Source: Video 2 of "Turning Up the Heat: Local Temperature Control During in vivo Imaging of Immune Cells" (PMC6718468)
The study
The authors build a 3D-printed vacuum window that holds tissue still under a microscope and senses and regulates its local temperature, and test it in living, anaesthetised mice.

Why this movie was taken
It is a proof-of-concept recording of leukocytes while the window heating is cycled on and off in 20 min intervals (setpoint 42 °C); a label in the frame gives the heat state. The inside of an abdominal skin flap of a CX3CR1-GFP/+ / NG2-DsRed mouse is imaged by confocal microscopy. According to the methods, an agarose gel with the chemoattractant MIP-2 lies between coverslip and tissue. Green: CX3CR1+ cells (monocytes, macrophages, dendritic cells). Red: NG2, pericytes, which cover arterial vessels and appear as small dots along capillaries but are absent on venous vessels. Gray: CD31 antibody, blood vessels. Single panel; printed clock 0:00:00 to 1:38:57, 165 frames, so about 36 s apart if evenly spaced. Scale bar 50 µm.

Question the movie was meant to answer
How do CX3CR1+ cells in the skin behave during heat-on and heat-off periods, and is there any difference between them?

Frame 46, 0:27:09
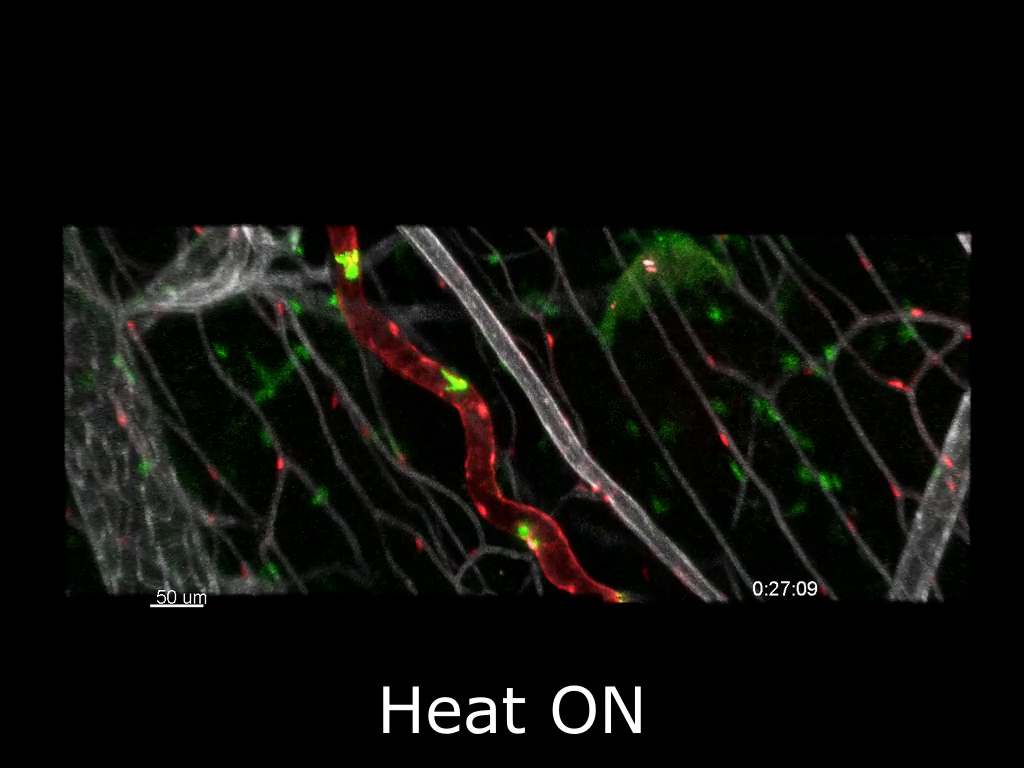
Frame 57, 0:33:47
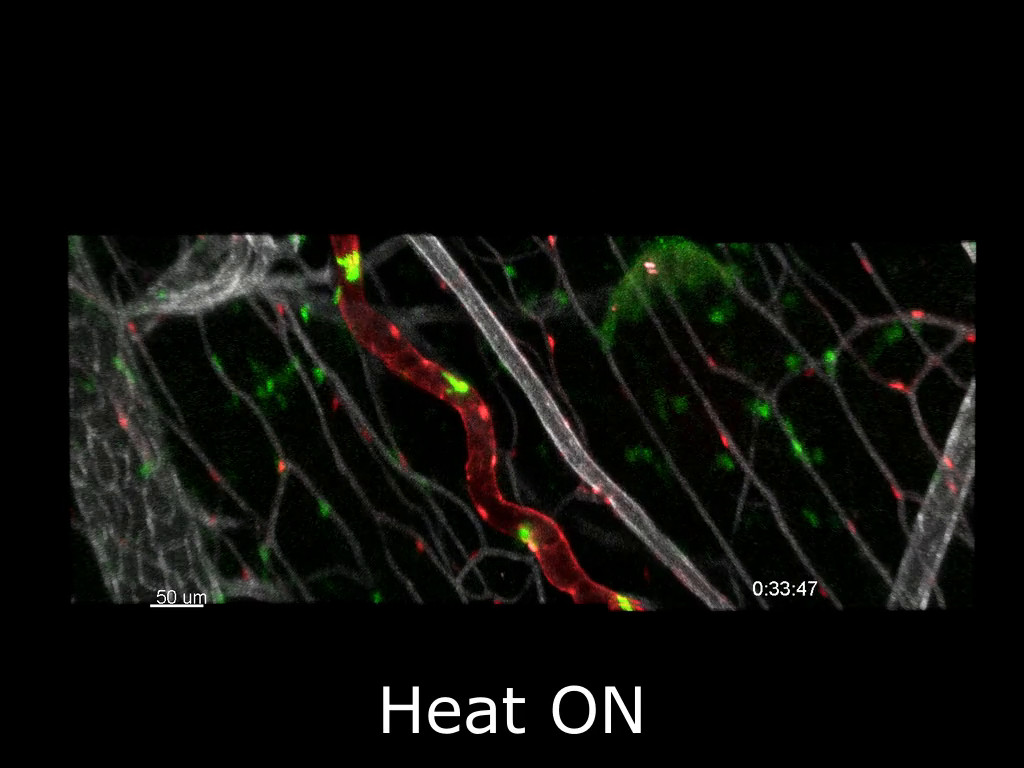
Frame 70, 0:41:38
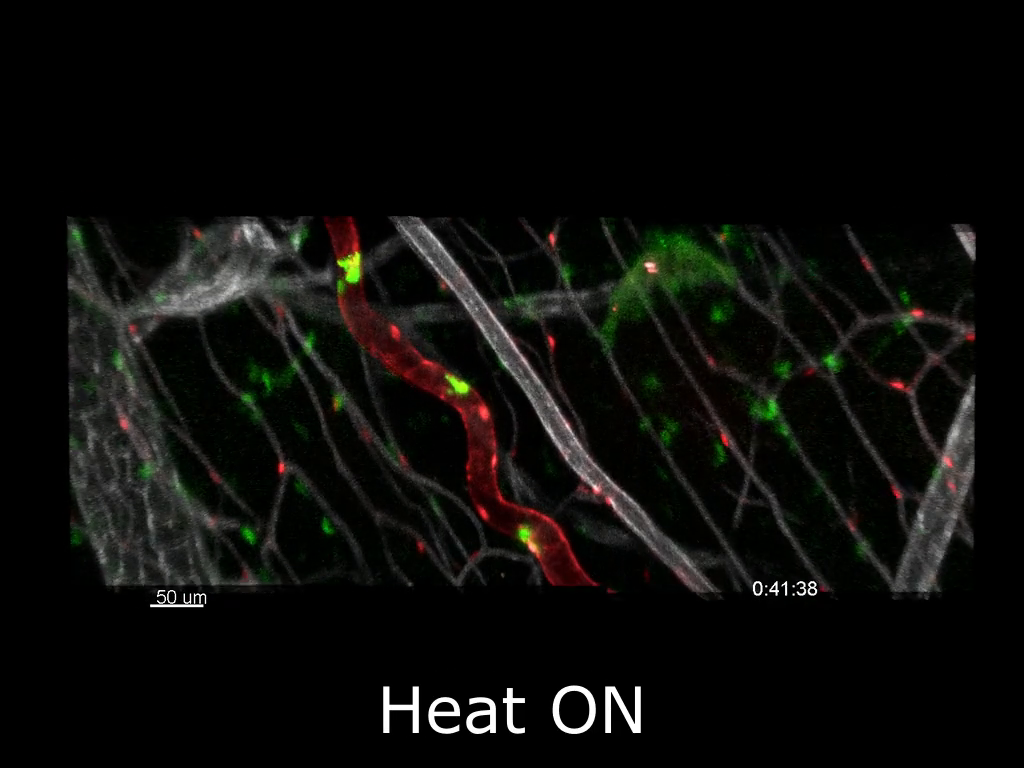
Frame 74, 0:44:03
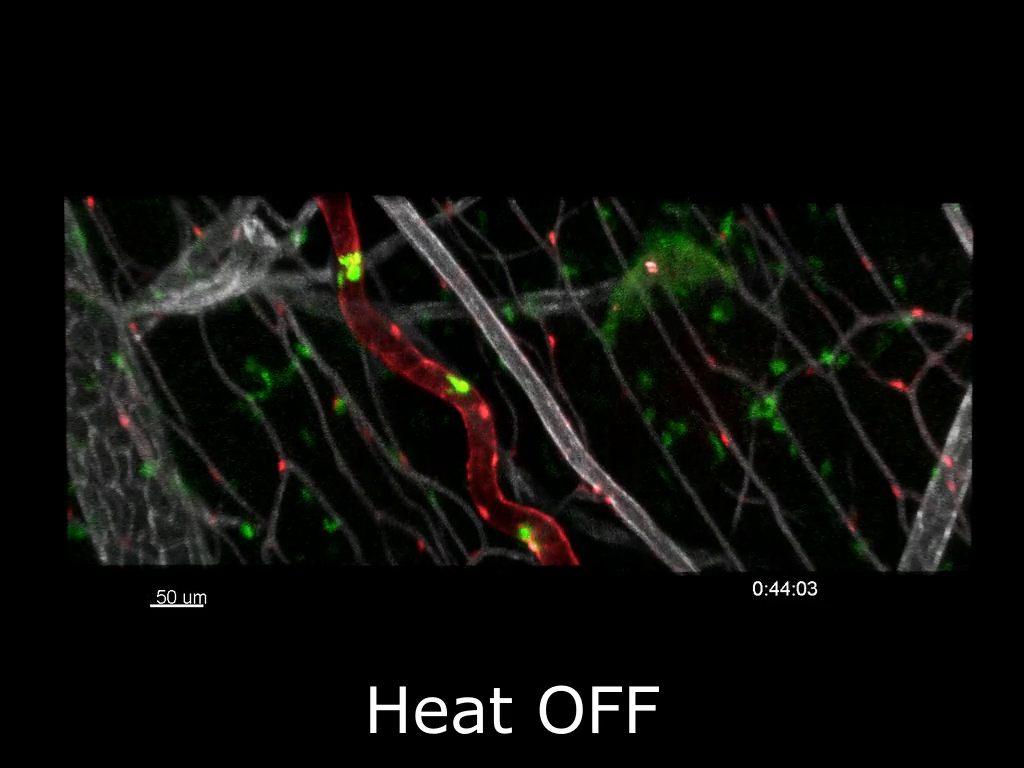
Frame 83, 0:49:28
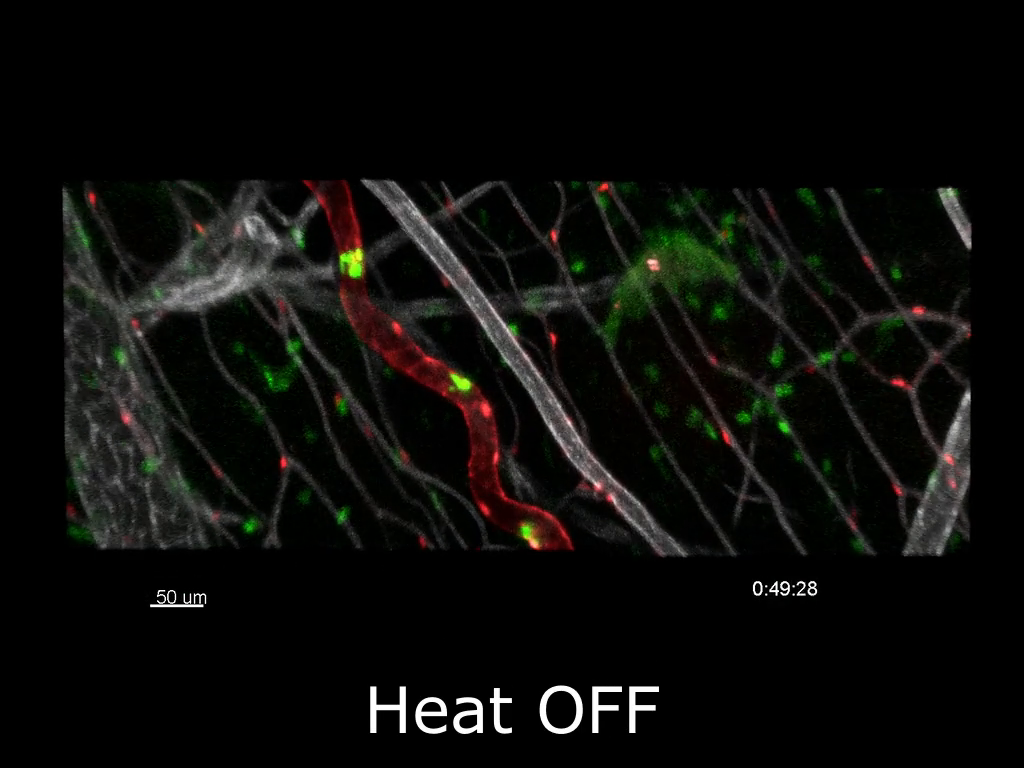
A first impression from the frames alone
A crawling CX3CR1+ cell reaches a capillary pericyte, stops, and stays for almost an hour across both heat states. Seen in frames: a compact CX3CR1-GFP cell moves down the capillary from about 0:27 to 0:41, covering very roughly 45 µm during the first heating. It stops when it overlaps an NG2+ body and stays paired with it to 1:38:57, through cool-down, reheating and second cool-down. The stop happens while heat is on and other cells still crawl, so neither cooling nor the late rundown explains it. Established knowledge: capillary pericytes can present adhesion molecules and chemokines that hold or instruct crawling leukocytes. Inference: the pericyte may act as a stop signal, turning a mobile cell into a perivascular resident. The notes follow the approach but not this long dwell.

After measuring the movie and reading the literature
One immune cell parks beside a capillary pericyte
In living mouse skin one crawling immune cell reached a presumed pericyte, slid across it and parked beside it for about 50 minutes, but only 1 of 5 arrivals at such spots ended in a long stay, about what chance allows, so the movie does not show that the pericyte stopped it.

First, what is missing: depth, any perturbation, and a second CX3CR1 movie. Touching and cause therefore cannot be tested here.

One CX3CR1+ cell in this skin flap does what the reader described. It was followed without a break from frame 36 to 165. It runs 62 µm alongside a capillary at 3.7 µm/min, meets an isolated NG2+ body, slides across it for another 8.5 µm and settles on its far side. From frame 81 to 165, about 51 min, the pair keeps 8-9 µm between centres, with scatter near localisation noise. The dwell spans cool-down, reheating and second cool-down.

Two details change the reading. The cell does not stop during heating: it is fastest at frames 67-69, brakes at frame 71, the first Heat OFF frame, and is nearly still by frames 79-83. And the NG2 body lies about 10 µm beside the bright capillary, next to a faint CD31+ spur.

Does the pericyte stop it? Long rests are common: 49 tracks rest for at least 20 min and 4 lie within 12 px of an NG2 body, as chance predicts; of 19 that had travelled first, only this cell does. Counting arrivals, 1 of 5 at NG2 bodies leads to a long stay, against 9% at other CD31+ sites, P = 0.20. In the neutrophil movie it is 0 of 13, a weak control.

Some results lean the other way. At 15 px, 3 of 8 arrivals stay, against 13-16%, P = 0.04-0.06; one of the three is seen over a broad vessel and another sits on a neighbouring capillary branch. A second cell halts against another NG2 body near the end, when almost nothing moves. Two passages are visible: a cell clears the body at (809,372) after roughly 10 min of overlap, and one crosses the body at (281,311), but both involve cells that end up parked nearby. Two other passages I first counted were withdrawn.

The population runs down throughout, from about half above 1.5 µm/min to none, a decline also visible in the authors' Figure 9D. The paper plots speed and does not discuss contacts; its supplementary images show neutrophils only.

Contact of these cells with capillary pericytes in the same reporter mice was described by Stark et al. 2013, known here through reviews, where contact aids migration. What remains new is one long dwell. Incidental parking explains it best; a stop signal is possible but rests on one clear event.

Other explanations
1. Pericyte stop or retention signal, about 17%. For: stable pair through reheating, 15 px encounter result, second late halt. Against: no excess at 12 px, none among travel-then-rest events, none in Video 1.
2. Stop at a vessel feature such as the faint CD31+ spur, where NG2 bodies also sit, about 15%. For: spur in averaged image. Against: faint and unresolved in projection; all-CD31 controls do not match such features.
3. Replacement, tracking or registration artefact, under 3%. Against: one track, stable references.
Not separate outcomes but possible parts of these: chance overlap at different depths (the NG2 body does not move when crossed, a check, which fits but does not prove it); cooling (braking at Heat OFF, a check, but no restart on reheating); phototoxicity or tissue decline (late immobility everywhere).

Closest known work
PMC6530229 (review, opened) is nearest: it describes Stark et al. 2013 Nat Immunol, skin of NG2-DsRed/CX3CR1-GFP mice. Extravasated neutrophils and monocytes are drawn by MIF to capillary and arteriolar NG2+ pericytes and contact them through ICAM-1; blocking ICAM-1 lowers frequency, velocity and duration of interactions. Same: reporters, tissue, contact type. Differs: TNF stimulus, and the outcome is more efficient migration. The original was not found in the open collection, so its contact durations are unchecked. Left as new: only one pair followed for about 51 min through heat cycling.
PMC5095456 (review, opened): same study summarised.
PMC12675291 (opened): CX3CR1+ capillary-associated macrophages in mouse skin, recruited to damaged capillaries over days. Differs: time scale; no pericyte docking in passages read.
PMC9672103 (abstract only): neutrophils crawl along venular pericyte processes towards mast cells.

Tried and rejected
- Replacement by other cells: rejected.
- NG2 body pushed by the cell: no movement beyond noise.
- Stops enriched near NG2: not at 12 px; borderline at 15 px in the encounter test only.
- Slower near NG2, docked cell left out: lower in 3 of 5 time blocks (0.47 v 1.07, 0.73 v 0.87, 0.41 v 0.58 µm/min), equal in one, higher in one with 2 points. Only 1-5 tracks per block, so inconclusive, but it leans against my reading.
- Neutrophil Video 1: none.
- Withdrawn from my first version: tracks 105 and 113 as passages. The 'body' at (512,340) looks like a vessel edge and (723,237) is cut by the field border.
Limits: tracks fragment (7 of 12 fast movers lost by frame 74); only 27 of 38 thresholded NG2 bodies lie in the tracked area.

